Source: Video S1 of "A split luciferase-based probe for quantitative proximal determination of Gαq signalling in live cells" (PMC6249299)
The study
The authors build a probe for Gαq signalling in live human HEK293T cells. One fragment of a red click-beetle luciferase is inserted in a loop of Gαq, the other is fused to its effector phospholipase C-β3. The probe is designed to give light, with the substrate D-luciferin, when the two fragments come together.

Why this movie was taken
To try the probe in live-cell bioluminescence microscopy. The cells express the probe and the human muscarinic M3 receptor. D-luciferin was added beforehand; the stage was at 37 °C. The first frame is before stimulation; the agonist oxotremorine (100 nM) was added after it. Luminescence is shown in false colour (arbitrary light units; red to yellow-white, apparently dim to bright) over a grey image of the cells, probably transmitted light. Single panel; 5 min exposure per frame, 25 frames; no clock or scale bar is visible in the frames checked. A separate movie shows cells pre-incubated with the antagonist atropine.

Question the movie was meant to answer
Does luminescence change after the agonist is added, with what time course, and where in the cells?

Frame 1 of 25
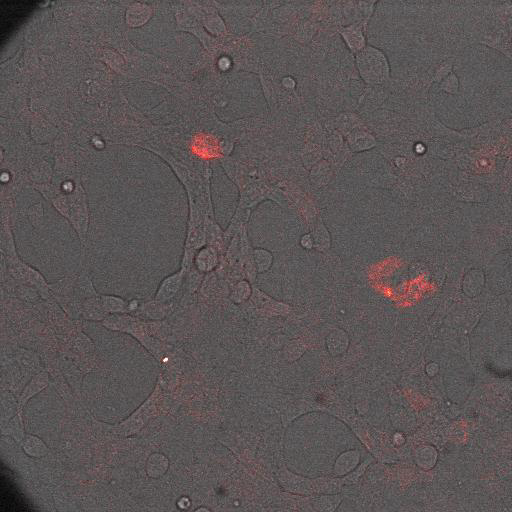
These HEK293T cells carry a relay that turns an extracellular agonist into a membrane signal. Oxotremorine should activate the M3 receptor, which drives Gαq to swap GDP for GTP. GTP-bound Gαq then binds phospholipase C-β3, which in cells generally cleaves PIP2 into IP3, releasing calcium, and diacylglycerol. PLC-β also speeds GTP hydrolysis by Gαq, so each complex is normally short-lived and sustained signalling needs repeated receptor activation [PMC2518520]. Here the luciferase fragments on Gαq and PLC-β3 should rejoin when the two proteins meet, so light reports their proximity, scaled by probe expression, D-luciferin and ATP.

Before agonist, the cells already show a low, uneven basal signal. One compact cell and one cell or small cluster emit clearly, while most of the attached network is barely above noise. This spread probably reflects unequal probe expression, with some Gαq–PLC-β3 association occurring without agonist. The brighter cluster glows as an open C with one hot spot. Its dim middle is open on one side and bordered by a rounded, nearly dark cell, so a gap or weakly expressing cell is likelier there than a nucleus. Wide-field light from thick cells cannot separate plasma membrane from cytoplasm. The isolated, saturated speck is more likely a detector event in the 5 min exposure than signalling. This frame is the baseline for each cell's response.

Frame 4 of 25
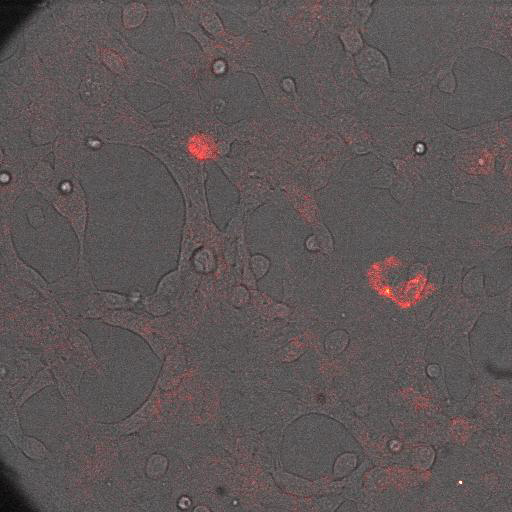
Over the first three exposures after oxotremorine, roughly 15 minutes, Gαq and PLC-β3 appear to be coming together more often, and in many cells rather than a few. The second frame differs little from baseline. By the fourth, the bright cluster emits more strongly, and cells that were near noise, such as the elongated cell at the network's edge and several spread cells, now show faint but recognisable light; across the field, cell light is up by roughly a third.

This onset is slow for the steps involved. In other cells Gαq recruits another effector, p63RhoGEF, within seconds of receptor activation [PMC5105084], and purified firefly luciferase fragments regain activity in about a second when their partners bind [PMC3626928]. The delay therefore probably lies elsewhere: complexes of this particular probe accumulating under repeated M3 activation, agonist mixing into the dish, or luciferin supply still rising. The atropine movie helps test whether the rise needs the receptor.

The cluster keeps its dim centre and its brightest spot, so the signal strengthens where probe already glowed, without visible relocation. The saturated speck appears somewhere new in each frame, which supports a detector event.

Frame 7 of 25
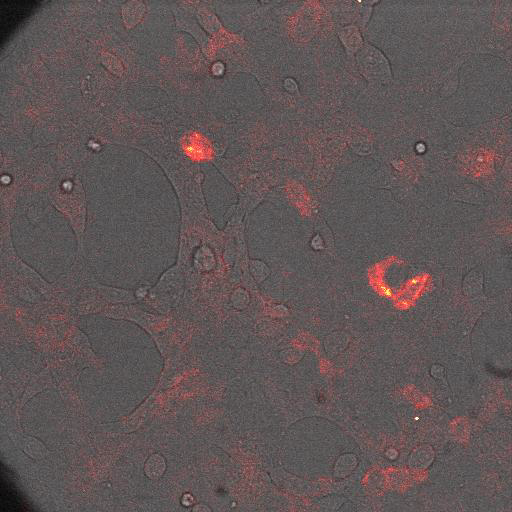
Gαq–PLC-β3 proximity is building faster about half an hour after oxotremorine, with no sign of a peak. Over these three exposures the cells gain roughly twice as much light as over the previous three, so the response began with a lag and is now accelerating; the field's cell light stands at about twice baseline. The compact cell and the bright cluster develop several intense patches, and dimmer cells, such as the elongated one at the network's edge, now stand out as whole cells. A shared rise from very different baselines suggests that a common input, such as the bath-applied agonist, sets the timing while probe expression largely sets each cell's amplitude.

M3 receptors can desensitise in other work. The continued rise therefore suggests that enough receptors keep reloading Gαq with GTP, or that this probe's complexes separate slowly; increasing luciferin supply remains possible, since it too would be shared by all cells. Light thus need not track PIP2 cleavage or calcium.

The signal still intensifies largely in place. The elongated cell is also beginning to shorten, so a little of its brightening may come from thicker cytoplasm.

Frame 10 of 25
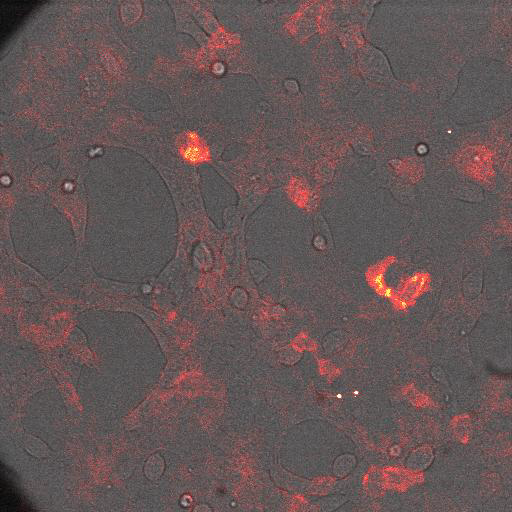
About 45 minutes after oxotremorine, Gαq–PLC-β3 proximity is rising at its fastest so far. Cells across the field gain about half as much again in these three exposures as in the previous three, and their combined light reaches roughly three and a half times baseline. The steep rise is clearest in moderate emitters: the elongated cell at the network's edge, the small neighbouring cells below it and a broad two-lobed emitter gain by half or more, while the compact cell and bright cluster gain proportionally less. Cell-free gaps stay dark, so the gain comes from cells rather than a general background rise.

The elongated cell has shortened by about a third since the first quarter of an hour. Greater thickness may concentrate some of its light, but its summed light also rises by about half in this interval, so compaction alone does not explain its response.

An accelerating rise this long after agonist fits Gαq being reloaded faster than complexes separate. A slow rise in luciferin supply would look similar.

The bright cluster gains intense patches along the same arms. One arm and one of the small cells show a dim interior with a brighter surround, fitting nuclear exclusion within individual cells; the larger opening between the arms is more probably a gap or a weakly expressing cell. Membrane recruitment still cannot be resolved.

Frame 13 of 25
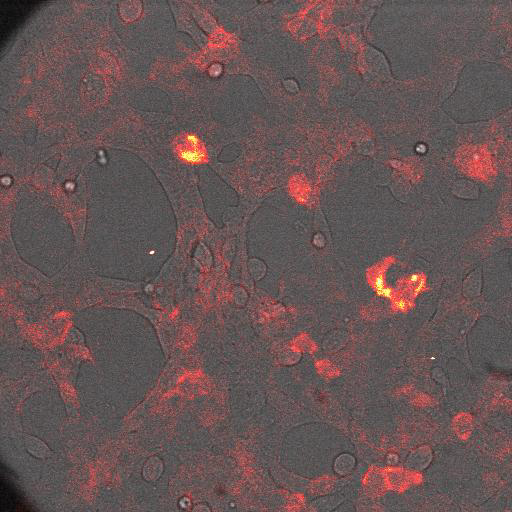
About an hour after oxotremorine, Gαq–PLC-β3 proximity is still increasing substantially, but the rise has begun to slow. The field gains about three quarters of what it gained in the previous three exposures. The gain is shared: the compact cell, the elongated cell at the network's edge, the small cells below it and the two-lobed emitter each brighten by about a quarter to a third, and the bright cluster and weak cells in the connected network also rise. No cell has clearly reached a balance between complex formation and separation. A shared slowing fits a common cause, such as M3-driven formation being matched by growing loss as complexes accumulate; a luciferin supply approaching its limit would look much the same.

Cell shape also influences where the light appears. The compact cell shifts slightly and gathers its intense patches into a broad lower zone and a separate upper patch, and the bright cluster's intense patches rearrange along its arms, so local brightening may reflect thicker cytoplasm or moving membrane as well as new complexes. The elongated cell, by contrast, keeps about the same length while it brightens. The small cell's dim interior, which I read as nuclear exclusion, has largely filled in, making that reading less secure; the cell may have changed shape, or the gap was partly photon noise.

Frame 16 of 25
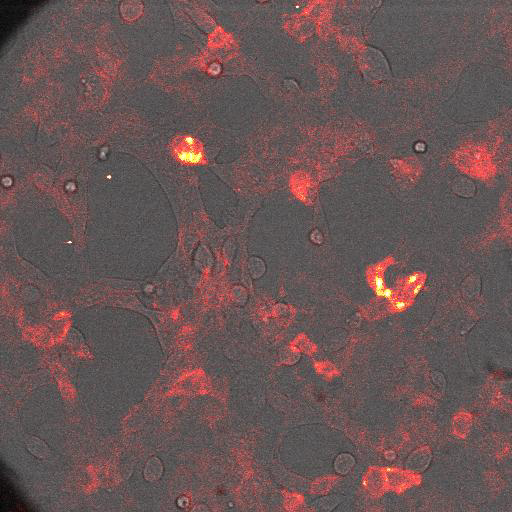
About 75 minutes after oxotremorine, Gαq–PLC-β3 proximity is sustained and still rising, more slowly and most clearly in moderate emitters. The two-lobed emitter, the small cells below the elongated cell and a broad flat cell elsewhere in the network gain by roughly a seventh, the elongated cell by about a tenth, and the compact cell by somewhat less while its upper patch and lower band become more sharply separated. The brightest cells may be nearing balance between complex formation and loss, although their colour scale is close to its top and could hide further gain. There is no decline, so neither receptor desensitisation nor luciferin or ATP depletion dominates yet.

The small cell's dim interior, which I said had filled in, is visible again, and a few other cells now show brighter surrounds. Momentary filling was therefore probably noise or a shape change, and nuclear exclusion regains support. Such rims could also include plasma-membrane complexes, where Gαq normally meets PLC-β, but thicker cell edges would look similar. The two-lobed emitter shows a brighter band between two dimmer interiors, so it is probably two cells in contact. The cluster's patches sharpen along the same arms, without clear relocation.

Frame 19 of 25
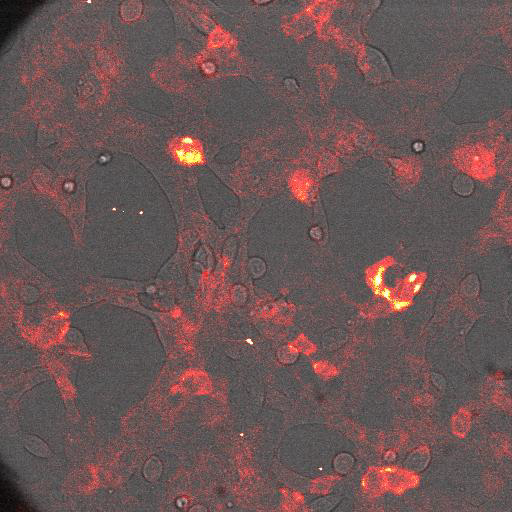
About 90 minutes after oxotremorine, Gαq–PLC-β3 proximity is still increasing, at a bit more than a third of its fastest rate, so complex formation still exceeds loss. The field gains nearly a tenth over these exposures, more than its frame-to-frame noise, and the gain is uneven. The two-lobed emitter and the broad flat cell gain about a tenth, the elongated cell slightly less, and the dimmest network cells only a few per cent, so the weak emitters look closest to balance. The compact cell's lower band broadens, and the cluster's patches lengthen and partly join along one arm. Because both keep changing shape, thicker cytoplasm or folded membrane could explain this as well as new complexes.

Several rounded or oval cells remain nearly dark beside glowing neighbours, even though they share the same luciferin and agonist. They probably express little probe, which supports unequal expression as the main source of cell-to-cell differences, although low ATP or poor health could contribute.

Bright surrounds around dim interiors persist in a few moderate emitters, which fits nuclear exclusion, but membrane and cytoplasmic complexes remain indistinguishable.

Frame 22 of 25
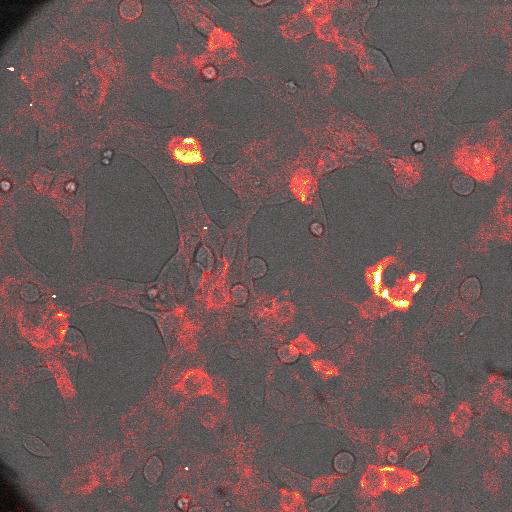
About 105 minutes after oxotremorine, Gαq–PLC-β3 proximity is approaching a plateau: the field gains only about 4% over these exposures, half of the previous interval's gain. The dim spread cells hold nearly steady, while several moderate emitters still gain about a tenth. No cell group loses its light, so M3 desensitisation or substrate depletion still does not outweigh whatever sustains the complexes.

The most visible gains lie at cell margins. The broad, two-lobed emitter beside a dim oval cell develops a longer intense line along one edge, and the band between its lobes brightens. That band keeps about the same contrast with the lobe interiors as before, so the whole pair is brightening rather than complexes moving to the contact. The compact cell's upper patch and lower band now join along one side around a dimmer centre, and an arched cell keeps and strengthens its rim. Upright or apposed membranes would concentrate light in projection, so these margins allow for plasma-membrane complexes, but thick edges and nuclear exclusion could produce them too. The bright cluster keeps its layout, yet its patches enlarge and more of them reach the top of the colour scale, so it has not stopped gaining.

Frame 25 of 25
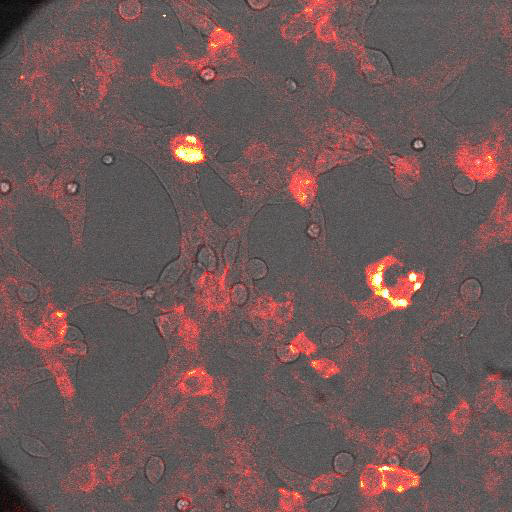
Gαq–PLC-β3 proximity is sustained to the end of the movie, about two hours after oxotremorine. The weak network cells and the small cell furthest below the elongated one have levelled off, so formation and loss of luminous complexes probably balance there. Brighter cells still gain: the two-lobed emitter brightens most, and the compact cell and the cluster push more of their area to the top of the colour scale. There is no net decline from receptor desensitisation or substrate loss.

The band at the junction of the two-lobed emitter now shows as a continuous bright line, and one lobe has a fuller rim. Because the band has brightened in step with the lobes since well before now, this reflects the pair's overall gain, not new recruitment to the contact. It still fits two touching cells, whose apposed membranes or thick edges would add their light. The arched cell has drawn in its side extension and rounded up, and its rim has closed around a dim centre, which fits nuclear exclusion as well as membrane complexes. The compact cell's lower band fills in but is again separate from its upper patch, so the joining I noted earlier was transient.

Overall, light lagged, rose fastest about half an hour to 45 minutes after agonist, and then slowed steadily without falling, mostly in place. Whether that rise requires M3 activation rests on the atropine comparison.

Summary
Oxotremorine should activate the M3 receptor, which loads Gαq with GTP so that it binds PLC-β3. Here that meeting should rejoin two luciferase fragments, so light reports proximity rather than PIP2 cleavage or calcium. Before agonist, one compact cell and one bright cluster already glow, showing basal probe association. Little changes in the first exposure after agonist, but by about 15 minutes (frame 4) many cells emit more. Light then accelerates, rises fastest at about 30 to 45 minutes (frames 7 to 10), reaches half its total gain near 45 minutes and about four fifths near 70 to 75 minutes (frames 15 to 16), and keeps slowing afterwards.

There is no true plateau across the field. Between about 90 and 120 minutes (frames 19 to 25) the weak network cells level off, while several moderate emitters, including the two-lobed pair, still gain, and the brightest cells reach the top of the colour scale. No general decline appears. Complexes are probably replenished at least as fast as they are lost. Neighbouring cells differ greatly, probably through probe expression.

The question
Luminescence clearly increases after agonist, to roughly six times the baseline cell light as displayed, with a lag, a steep phase and a long slowing. Five-minute exposures cannot resolve the onset. The slow rise need not match Gαq activation: purified split firefly luciferase reports binding within about a second and reversibly [PMC3626928], and a split click-beetle assay of receptor–arrestin binding peaked within 5 to 20 minutes [PMC4053796].

In the atropine movie this surge is absent. Cell light there falls at first, during two exposures with background haze and a few after, then creeps up: about 1.7-fold in the brightest cells between frames 6 and 22, against about two- to fourfold in cells here over the same frames. This supports a need for the receptor. It is one field of dimmer cells, with agonist timing and display scaling not shown, so it is not proof; its slow creep suggests that rising luciferin, probe expression or incomplete block also contributes.

The light comes from cells, since cell-free gaps stay dark, and it strengthens mostly where it began. Rims and a junction band allow for membrane complexes, but thick edges and nuclear exclusion remain possible.

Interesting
1. The two-lobed emitter has a bright band at its junction from about frame 6 onward, staying about 1.7 to 2 times as bright as the lobe interiors while the whole pair brightens. Complexes may lie in two apposed plasma membranes, or thick edges may overlap; the constant contrast argues against late enrichment at the contact. Moderate confidence that it is a contact. Test with a membrane dye and a luciferase anchored to the membrane.

2. The brightest cluster holds discrete intense patches, one glowing before agonist and several by frames 7 to 10, which enlarge to the end. These could be membrane folds, thick cytoplasm, or internal compartments holding probe. The patches are clear; their identity is uncertain. Test with endosome and Golgi markers, confocal imaging of tagged probe, and an endocytosis inhibitor.

3. The elongated cell at the network's edge shortens by about a third as it brightens (frames 4 to 10), then keeps its length while its light continues to rise. Gαq can activate RhoA through p63RhoGEF in other cells [PMC5105084], so contraction could follow signalling; it could also be ordinary motility. Compaction concentrates light but cannot explain the whole rise, since summed light increases too. Low confidence in the cause, from one cell. Test with vehicle, Gαq and ROCK inhibitors, and a constitutive luciferase to correct for thickness.

